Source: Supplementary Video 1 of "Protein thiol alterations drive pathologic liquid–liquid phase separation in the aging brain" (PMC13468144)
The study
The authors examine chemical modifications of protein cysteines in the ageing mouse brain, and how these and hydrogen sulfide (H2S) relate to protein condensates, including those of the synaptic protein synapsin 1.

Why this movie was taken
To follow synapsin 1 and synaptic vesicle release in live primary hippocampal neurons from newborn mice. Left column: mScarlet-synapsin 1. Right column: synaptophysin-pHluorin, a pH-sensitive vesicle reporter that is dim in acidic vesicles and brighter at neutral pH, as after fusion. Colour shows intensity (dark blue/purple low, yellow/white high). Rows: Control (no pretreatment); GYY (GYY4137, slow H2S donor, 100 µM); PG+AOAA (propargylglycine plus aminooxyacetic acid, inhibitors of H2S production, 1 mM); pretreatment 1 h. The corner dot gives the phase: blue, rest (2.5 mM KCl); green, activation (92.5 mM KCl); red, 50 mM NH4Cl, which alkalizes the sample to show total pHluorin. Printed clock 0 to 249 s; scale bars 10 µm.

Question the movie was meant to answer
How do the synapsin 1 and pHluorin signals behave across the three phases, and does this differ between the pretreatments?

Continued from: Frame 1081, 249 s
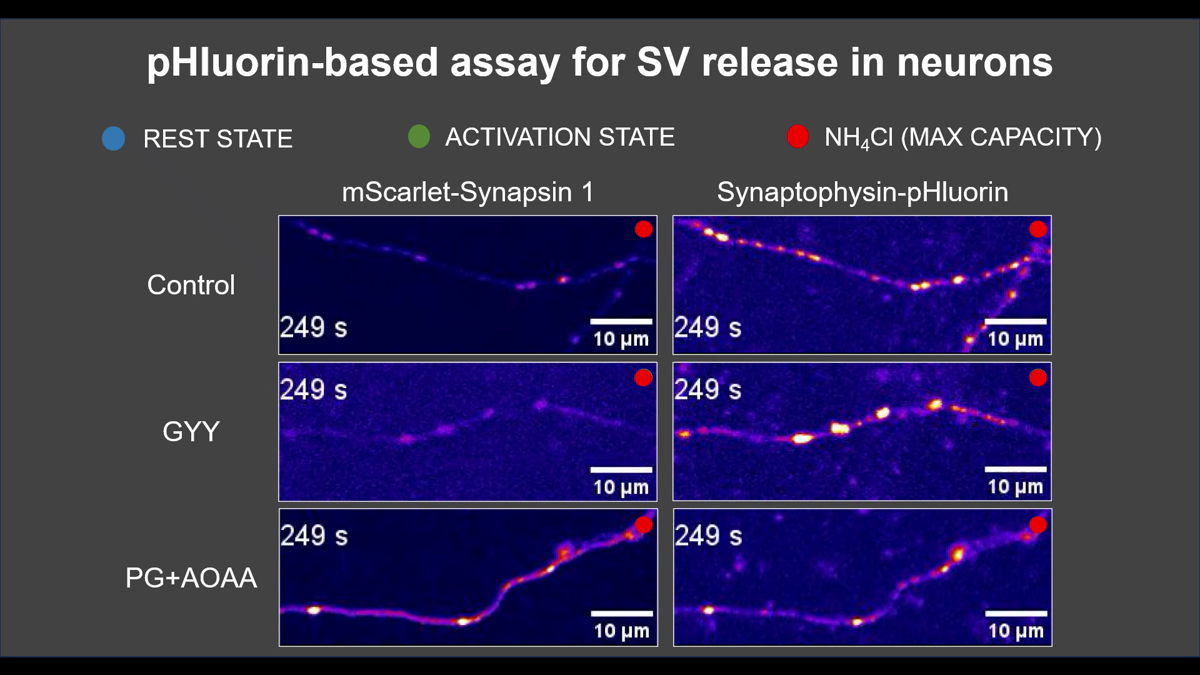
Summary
In presynaptic boutons, synapsin 1 holds synaptic vesicles in reserve clusters. Depolarization lets in calcium, which drives fusion and, from other work, triggers phosphorylation that loosens synapsin. At rest (to about 80 s), all three axons kept discrete synapsin 1 puncta and faint synaptophysin-pHluorin, so release was too low to detect. Responses began at about 82 s in GYY, 84 s in control and 118 s in PG+AOAA. In GYY and control, pHluorin rose within seconds while synapsin was still clustered, and synapsin then lost about half its punctate signal or more within roughly 10 s. Control pHluorin peaked at 91 to 95 s and fell early, with later flares at single boutons to about 210 s; GYY held high for some 40 s at all four boutons and longer at some. PG+AOAA peaked near 145 s at its accumulation, and two of its boutons dispersed partly, then regathered synapsin by about 157 s. By 240 s pHluorin had fallen in most boutons although KCl was still present. NH4Cl (from 241 s in GYY, about 245 to 248 s in the others) then unmasked acidic stores.

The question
Partly answered. The sequence is clear: clustered synapsin with dim pHluorin at rest, a fast pHluorin rise followed by synapsin dispersal in high KCl, a slow pHluorin decline during KCl, and a further rise in NH4Cl without a matching synapsin recovery. The axons differ mainly in what follows the first response. GYY sustains pHluorin longest and keeps synapsin dispersed; the control releases briefly but strongly, reaching about 0.5 to 1 of its later NH4Cl level on the display scale; PG+AOAA releases unevenly, about 0.4 at two boutons and near its full NH4Cl level at the accumulation, and regathers synapsin at those two boutons. This fits H2S favouring lasting dispersal and release. One axon per condition, a PG+AOAA start some 35 s later than the others, unequal resting signals and saturation prevent assigning the difference to H2S.

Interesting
First, two PG+AOAA boutons lose and regain compact synapsin puncta within about 40 s while KCl continues, whereas GYY puncta stay dispersed and control puncta recover little. In other neurons reclustering is described after stimulation ends, over about 3 min [PMC4504226]. Confidence is moderate that it happens and low that H2S is the cause; repeat with unsaturated images, add an H2S donor to the inhibitors, and test whether a phosphatase inhibitor prevents it.

Second, NH4Cl reveals many small sites between the main boutons in the control, beyond the fourth GYY bouton and beside the PG+AOAA accumulation. They could belong to the mobile vesicle pool shared between hippocampal boutons [PMC2908741], or be other acidic organelles; a synapsin packet moving at about 0.8 µm/s at rest shows that such traffic exists here. Their identity is uncertain; apply NH4Cl before stimulation and track a second vesicle marker.

Third, pHluorin falls while KCl is still present, and GYY synapsin stays dispersed meanwhile, so vesicle retrieval does not seem to need synapsin reclustering. Bleaching is unlikely, because the unresponsive stretch of the GYY axon stays steady. Confidence is moderate; block reacidification with bafilomycin to separate ongoing fusion from retrieval, and test whether the control flares are bursts of fusion.

